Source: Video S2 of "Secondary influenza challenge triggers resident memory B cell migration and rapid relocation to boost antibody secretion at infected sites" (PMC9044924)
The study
The authors infect reporter mice with influenza virus and use two-photon microscopy of living lung slices to follow memory B cells and plasma cells, weeks after a first infection and after a second challenge.

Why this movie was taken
It is part of the basic description of the lung before any second challenge. The slice comes from a BAT mouse (Blimp1-mVenus, AID-Cre, Rosa26-tdTomato) 46 days after infection with X31 influenza. tdTomato (red) permanently marks B cells that have been activated and their descendants; mVenus reports Blimp1, a plasma cell marker. Memory B cells are tdTomato-positive and mVenus-negative. Blue is not defined for this movie; another movie in the paper uses the collagen second harmonic signal to find alveolar borders. The field is in the alveolar region. Imaged depth 100 µm; the methods give one stack every 15-30 s. Part A is a wide field with time-coloured migration tracks; part B is a zoom on one cell from A. The printed clock is in minutes and may restart between parts. Printed scale bars 50 µm.

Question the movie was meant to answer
How do memory B cells in the lung behave over time, and how do they relate to the tissue around them, when there has been no second challenge?

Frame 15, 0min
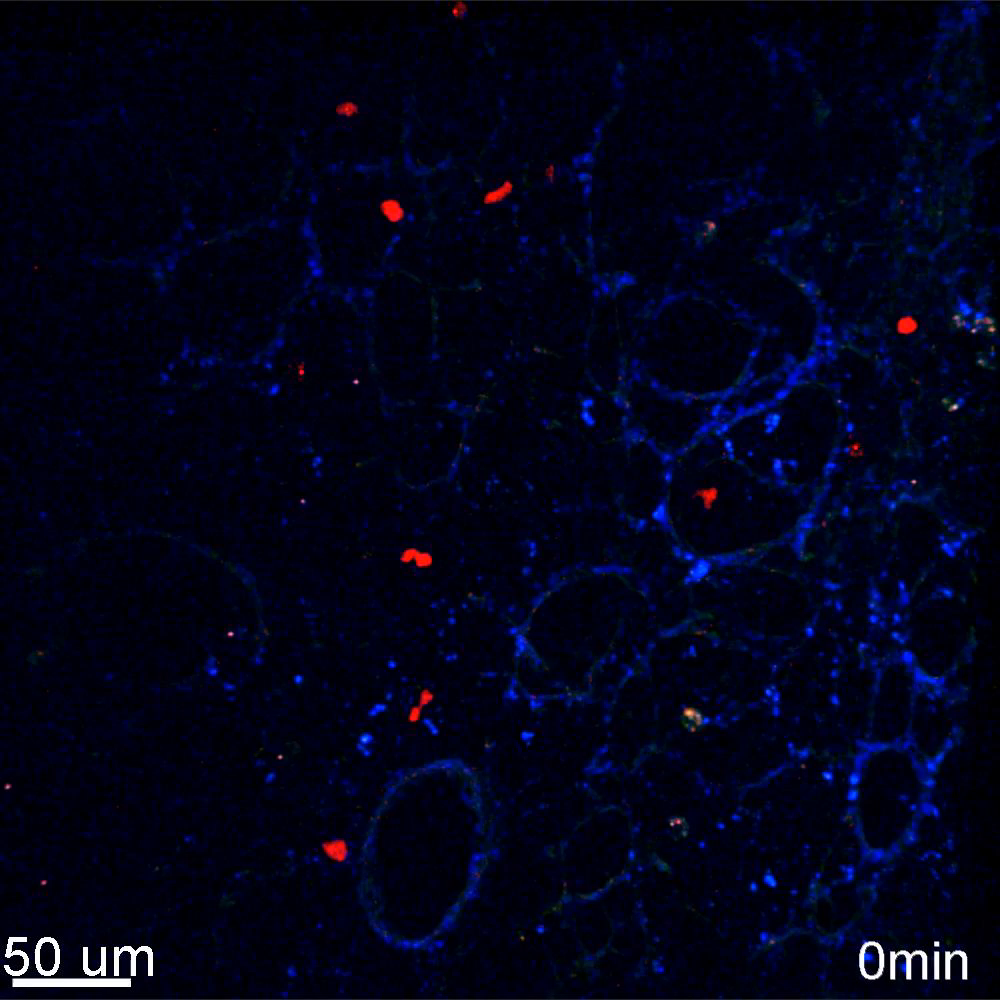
The alveolar lung here is a gas-exchange tissue that keeps a sparse guard of B cells after influenza has been cleared. During the infection, activated B cells switched on AID, and Cre then marked them and their descendants permanently with tdTomato. Those that became plasma cells should also carry Blimp1-mVenus; the movie's opening card names the cells shown here resident memory cells, tdTomato-positive and mVenus-negative, with limited mobility. In other work, lung-resident memory B cells protect against a second infection by making broadly reactive, often IgA antibody (PMC13262626). This movie asks what they do before that: patrol, or wait in place.

At day 46, about ten bright tdTomato-positive cells lie scattered singly among the airspaces, with no cluster in this field. They show no obvious mVenus, which fits memory cells. Thin walls, outlined by the collagen second harmonic signal, enclose airspaces some 50 µm or more across. Most cells sit near or between these walls; one appears inside an alveolar outline, but in a deep stack it may lie on a wall above or below. Some cells are round, others elongated, two-lobed or irregular, which suggests crawling or squeezing, though one frame cannot show movement. Granular cells with mixed signal are probably autofluorescent macrophages.

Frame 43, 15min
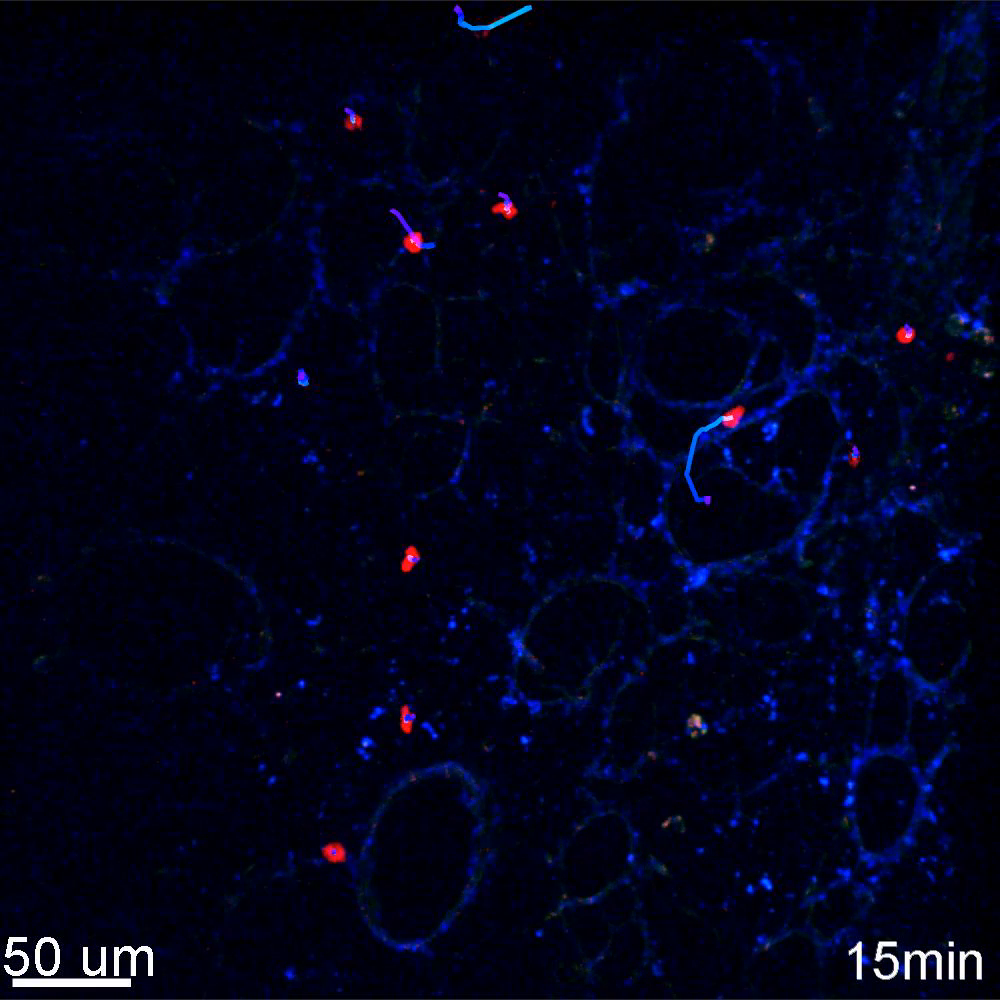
The memory B cells are doing both things at once: most wait in place while a few patrol. The cell that appeared inside an alveolar outline held its position for about 7 minutes as its tdTomato profile shrank. It nearly vanished at about 8 minutes, showed as thin fragments more than 10 µm away by 9–10, and then became a full body again. If this is one cell throughout, it travelled some 45 µm in 8 minutes, roughly 5–6 µm/min, and it now lies against the septum between neighbouring airspaces. It probably squeezed through a narrow space or dipped out of the imaged depth during the gap. Its curved route fits crawling on the alveolar wall rather than crossing open air.

A second cell moved about 20 µm early, then stalled and turned back, so patrolling is stop-and-go. A dim third cell at the edge of the field breaks into fragments that jump sideways, too ragged to read as one cell's path. Most others stayed within about a cell diameter, with slight tissue drift explaining part of their shift. Yet the two-lobed and dumbbell-shaped cells became more compact, suggesting that stationary cells still remodel their actin and probe their surroundings.

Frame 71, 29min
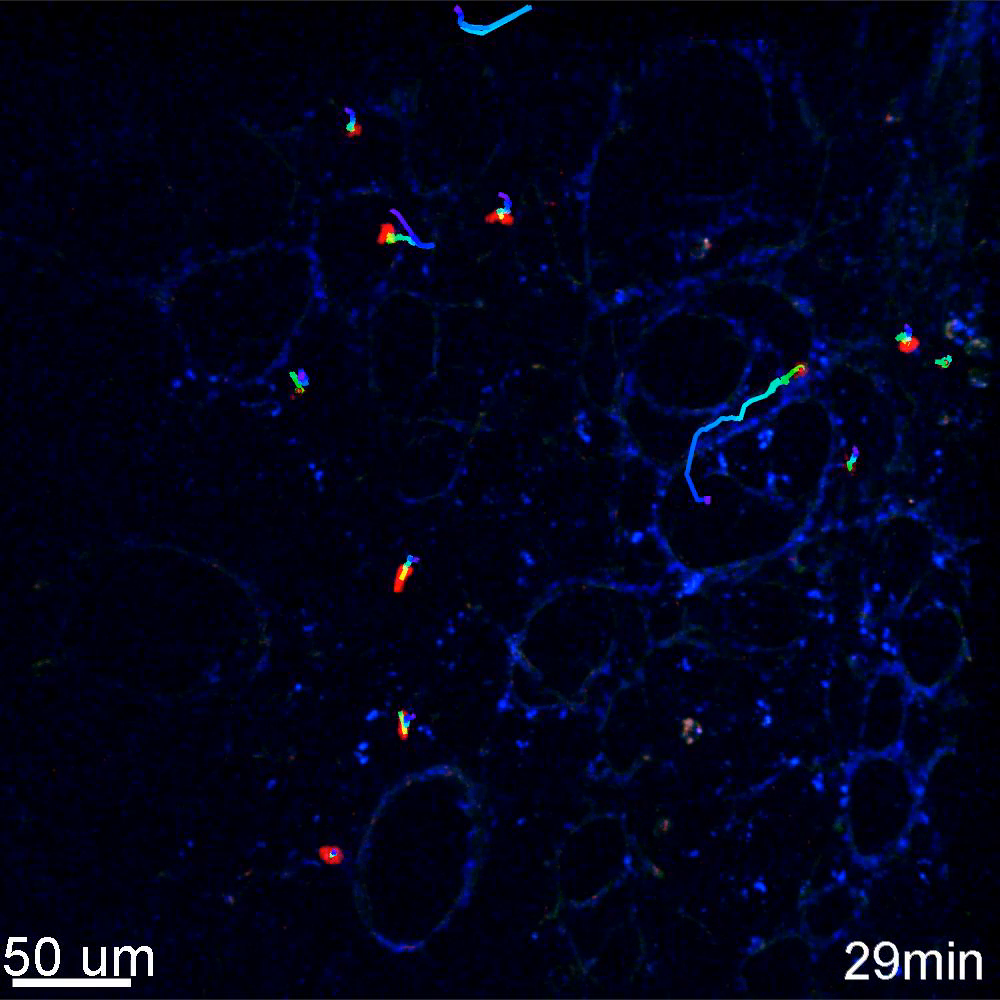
The patrolling memory B cell is now following the septum between two neighbouring airspaces, in bursts rather than at a steady pace. It waited for about 2 minutes, ran roughly 20 µm along the wall in the next 2–3, slipped back a few micrometres, then crept toward the corner where septa meet. Staying with the wall after its curved approach strengthens the case for crawling within or on the tissue, probably guided by matrix or stromal cells. Its tdTomato profile is now small and dim, so it is probably slipping deeper; loss of the cell is less likely.

The second mobile cell resumed its reversal and lies close to where it began, so it is searching locally and covering little net distance. The cell above the oval airspace rocks back and forth along one line, with swings that reach about 10 µm by 23–29 minutes and bring it back each time. Its front and rear probably keep swapping ends. Its neighbour farther from the airspace has stretched out and advanced about 8 µm along its long axis, more than the 2–3 µm tissue drift. Staying local is therefore not the same as resting. The rest barely moved, and the round cell beside the oval airspace still holds its place.

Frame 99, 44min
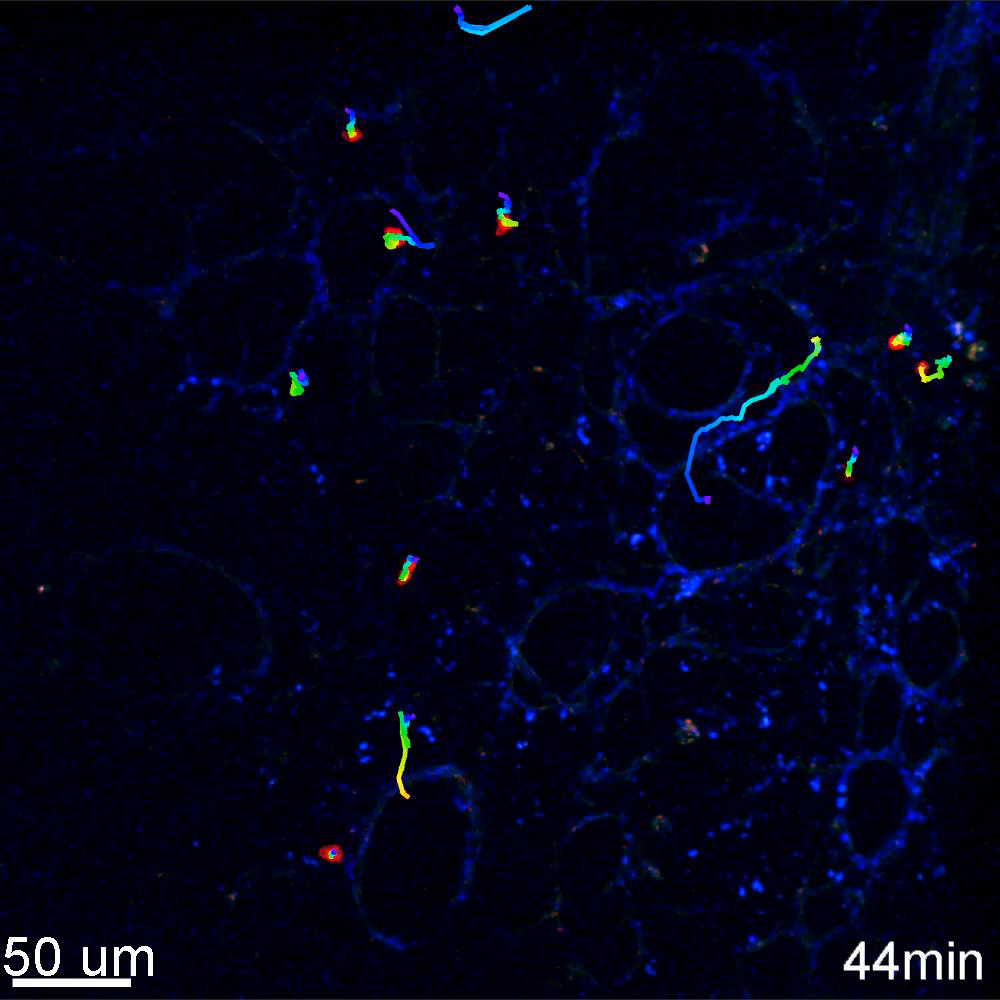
A second memory B cell has switched from rocking in place to patrolling. The cell above the oval airspace swung toward that airspace by about 30 minutes and back by 32, some 10 µm each way, and stayed there until about 34. It then ran 30–35 µm in the next 7, about 5 µm/min, similar to the first patroller, with a short pause at 37–39 minutes. It ran along the same line it had been rocking on, so a front it had tried before probably persisted this time. It reached the airspace wall, and by 44 minutes its tdTomato body is gone from view. It probably followed the wall out of the imaged depth, though this cannot be confirmed.

The first patroller crept only about 14 µm into the septal corner and also faded out. Near the probable macrophages, another cell emerged and made a hooked path of roughly 15–20 µm, suggesting local probing rather than directed travel. The cell that stretched earlier has pulled its front back about 3 µm, but its rear has not returned, so it keeps most of its earlier advance. The round cell beside the oval airspace stays put even as a neighbour runs close by, so local tissue alone probably does not set motility; each cell's own state or contacts may matter.

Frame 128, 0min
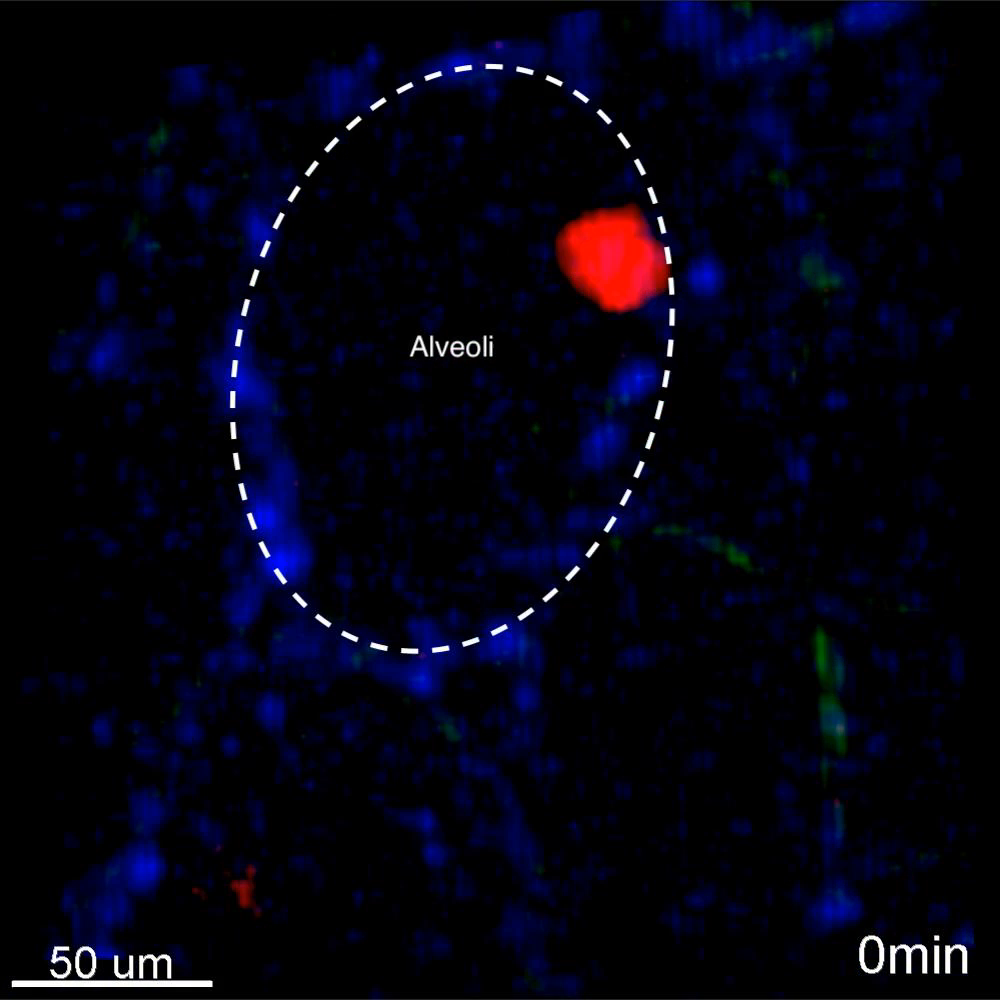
By the end of the wide view, most memory B cells keep to their posts, while a few still search locally. Neither runner comes back into view. The cell with the hooked path doubles back about 8 µm at 45–47 minutes, and the second mobile cell makes a short move of about 7 µm away from where it had stalled. Both movements exceed the tissue drift, and neither takes the cell far.

The clock then restarts for a closer look at one memory B cell, which a box on the wide view marks as this same searching cell at the start of the recording. The cell sits round and compact just inside the outlined alveolar border, with no obvious mVenus, so it looks like a memory cell rather than a plasma cell. Contact with the wall probably gives it a surface to crawl on, but whether it lies in the septum or on its airspace face cannot be resolved. The zoom enlarges the wide view about 4.6-fold, which makes the cell about 9 µm wide, as expected for a lymphocyte; the zoom's own scale bar would make it about 25 µm and is too large by roughly 2.7-fold.

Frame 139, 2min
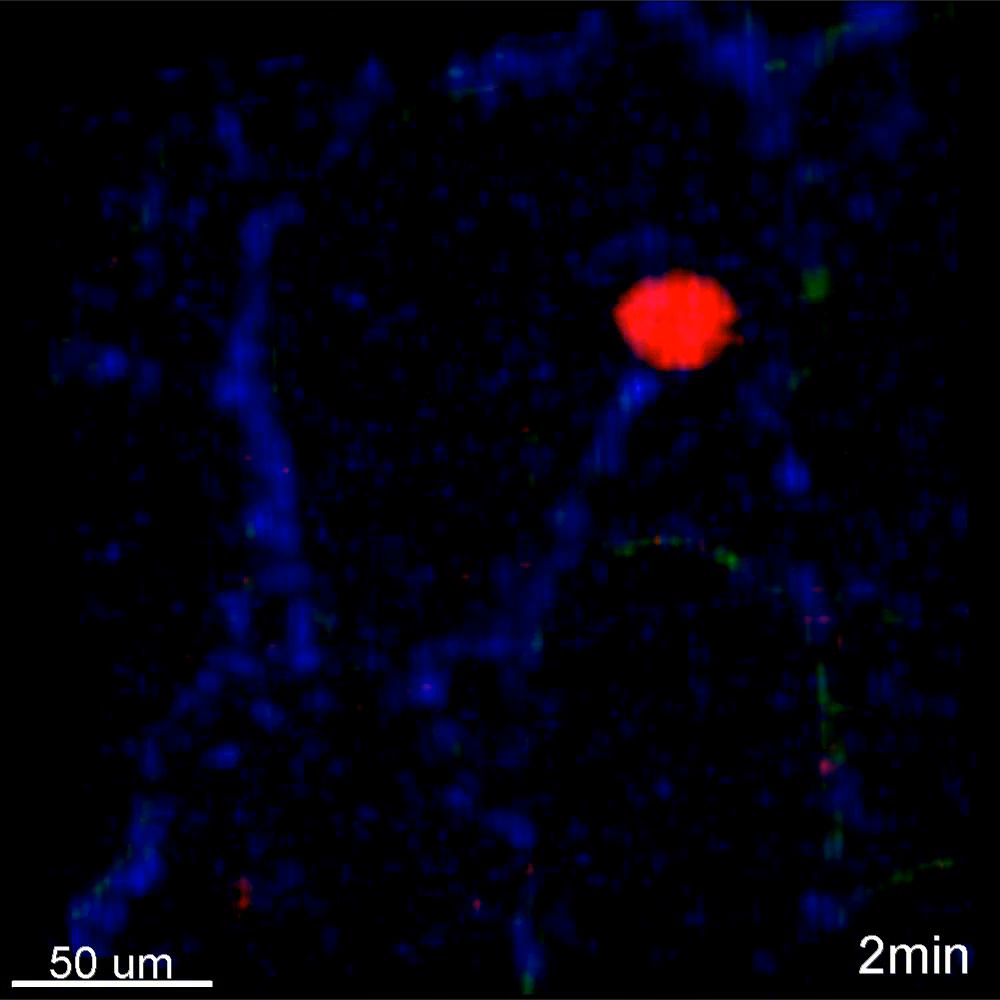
The memory B cell is probing and then moving: it first extends toward the alveolar wall, then pours its body after the extension. Over the first minute its body stays almost in place, flattening slightly and putting out a short, pointed protrusion on the wall side. Half a minute later it is an hourglass about 16 µm long and less than 6 µm wide, with one lobe still at the old site, one at the wall and a narrow waist between. By 2 minutes the whole cell has gathered at the front, about 7–8 µm from where it began, and is compact again. The nearby collagen barely shifts, so this is the cell's own crawling, probably driven by actin at the front and myosin contraction behind. The brief waist suggests it squeezed through a tight spot, though fast stretching alone could look the same.

The cell now straddles the line marked as the alveolar border, at the upper end of a collagen strand. It has therefore moved from beside the wall onto it, or into the septum, possibly through a gap in the collagen; depth is unresolved. It still shows no obvious mVenus, so this movement is compatible with a memory state.

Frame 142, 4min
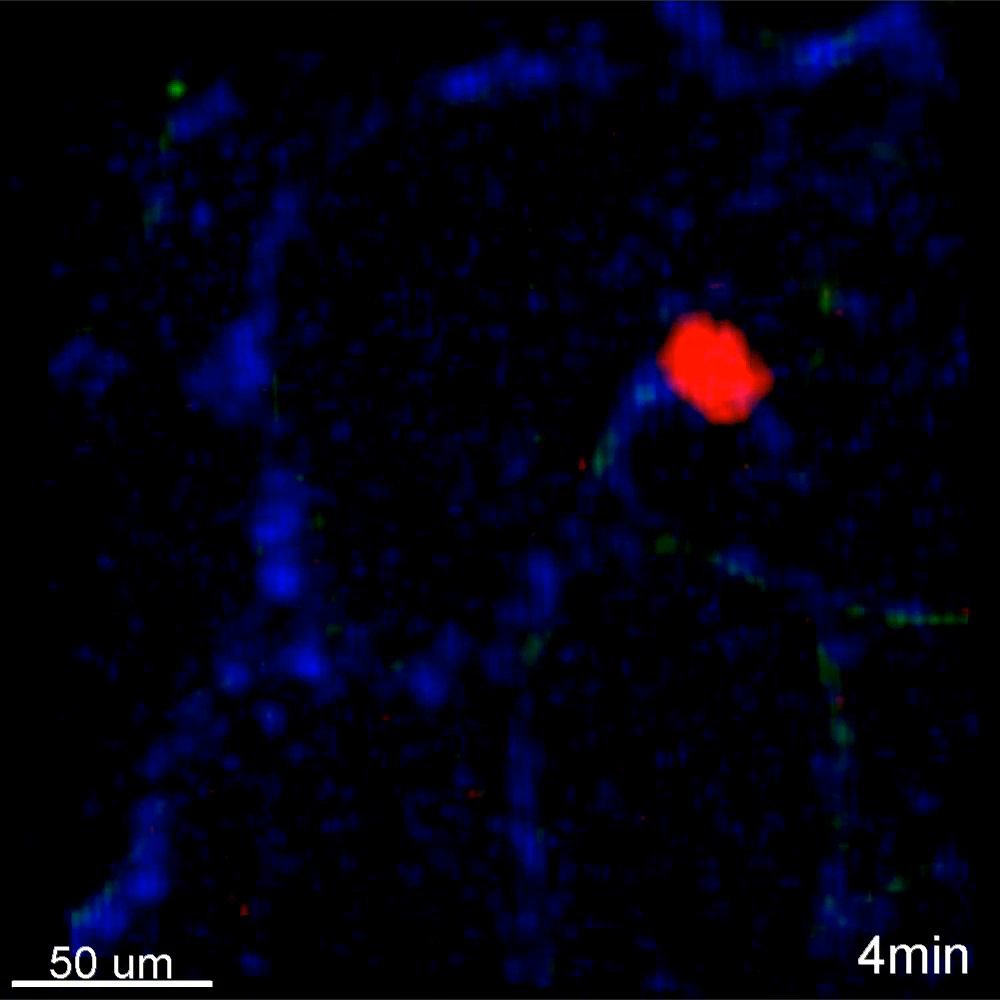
The memory B cell slows from its earlier burst to a steady crawl, turning its body to follow the alveolar wall instead of crossing it. It advances about half its own diameter in roughly 2 minutes, or some 4–5 µm for a 9 µm lymphocyte, while the collagen strand beside it barely moves. It first rounds up with little displacement, then lengthens and tilts along its path, so it has probably re-formed a front and rear, with actin pushing ahead and myosin drawing the rear in.

The cell now spans the gap between two collagen limbs that arch over a small airspace, moving off the end of the first limb toward the second. Keeping to this arch favours guidance by the septum, probably through adhesion to matrix or stromal cells, or confinement between them, though depth still hides whether the cell is inside the wall or on its surface. Its smooth outline and bright tdTomato suggest it remains intact.

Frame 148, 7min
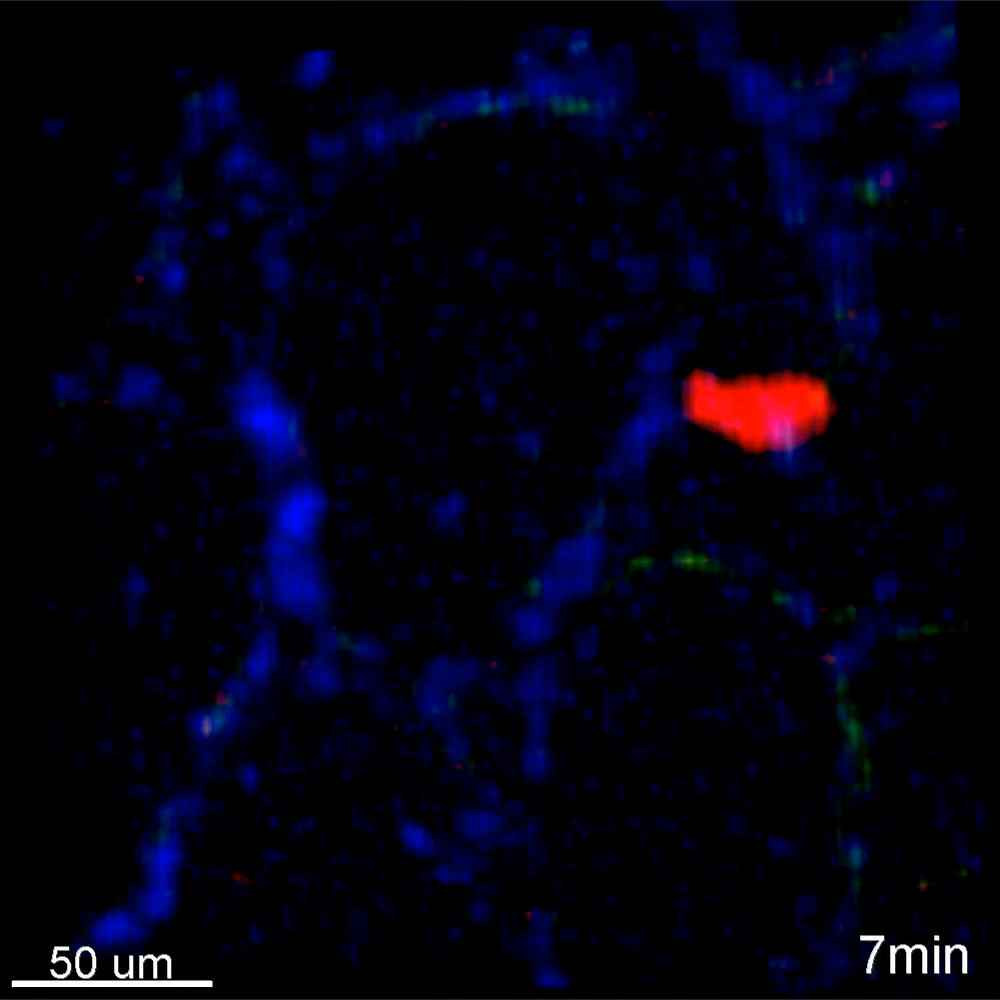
The memory B cell has paused its crawl and is probing where several alveolar walls seem to meet. It first stretches into a two-lobed shape toward the second collagen limb, then at about 5 minutes draws that extension back and rounds up. Within the next minute it pushes out a new, narrower protrusion aimed more toward the neighbouring septum. By 7 minutes the body has lengthened behind it to about 1.4 times its earlier diameter, some 12–13 µm for a 9 µm lymphocyte.

The rear stays near the first limb, and the tissue itself drifts slightly, so net advance is only about 2–4 µm. The cell probably builds actin at one front, lets it collapse, then rebuilds it elsewhere, with the rear still adherent or held in a tight space. It now overlaps the second limb, which may be an anchor or an obstacle. Sampling directions before committing could underlie the stop-and-go patrol seen in the wide view.

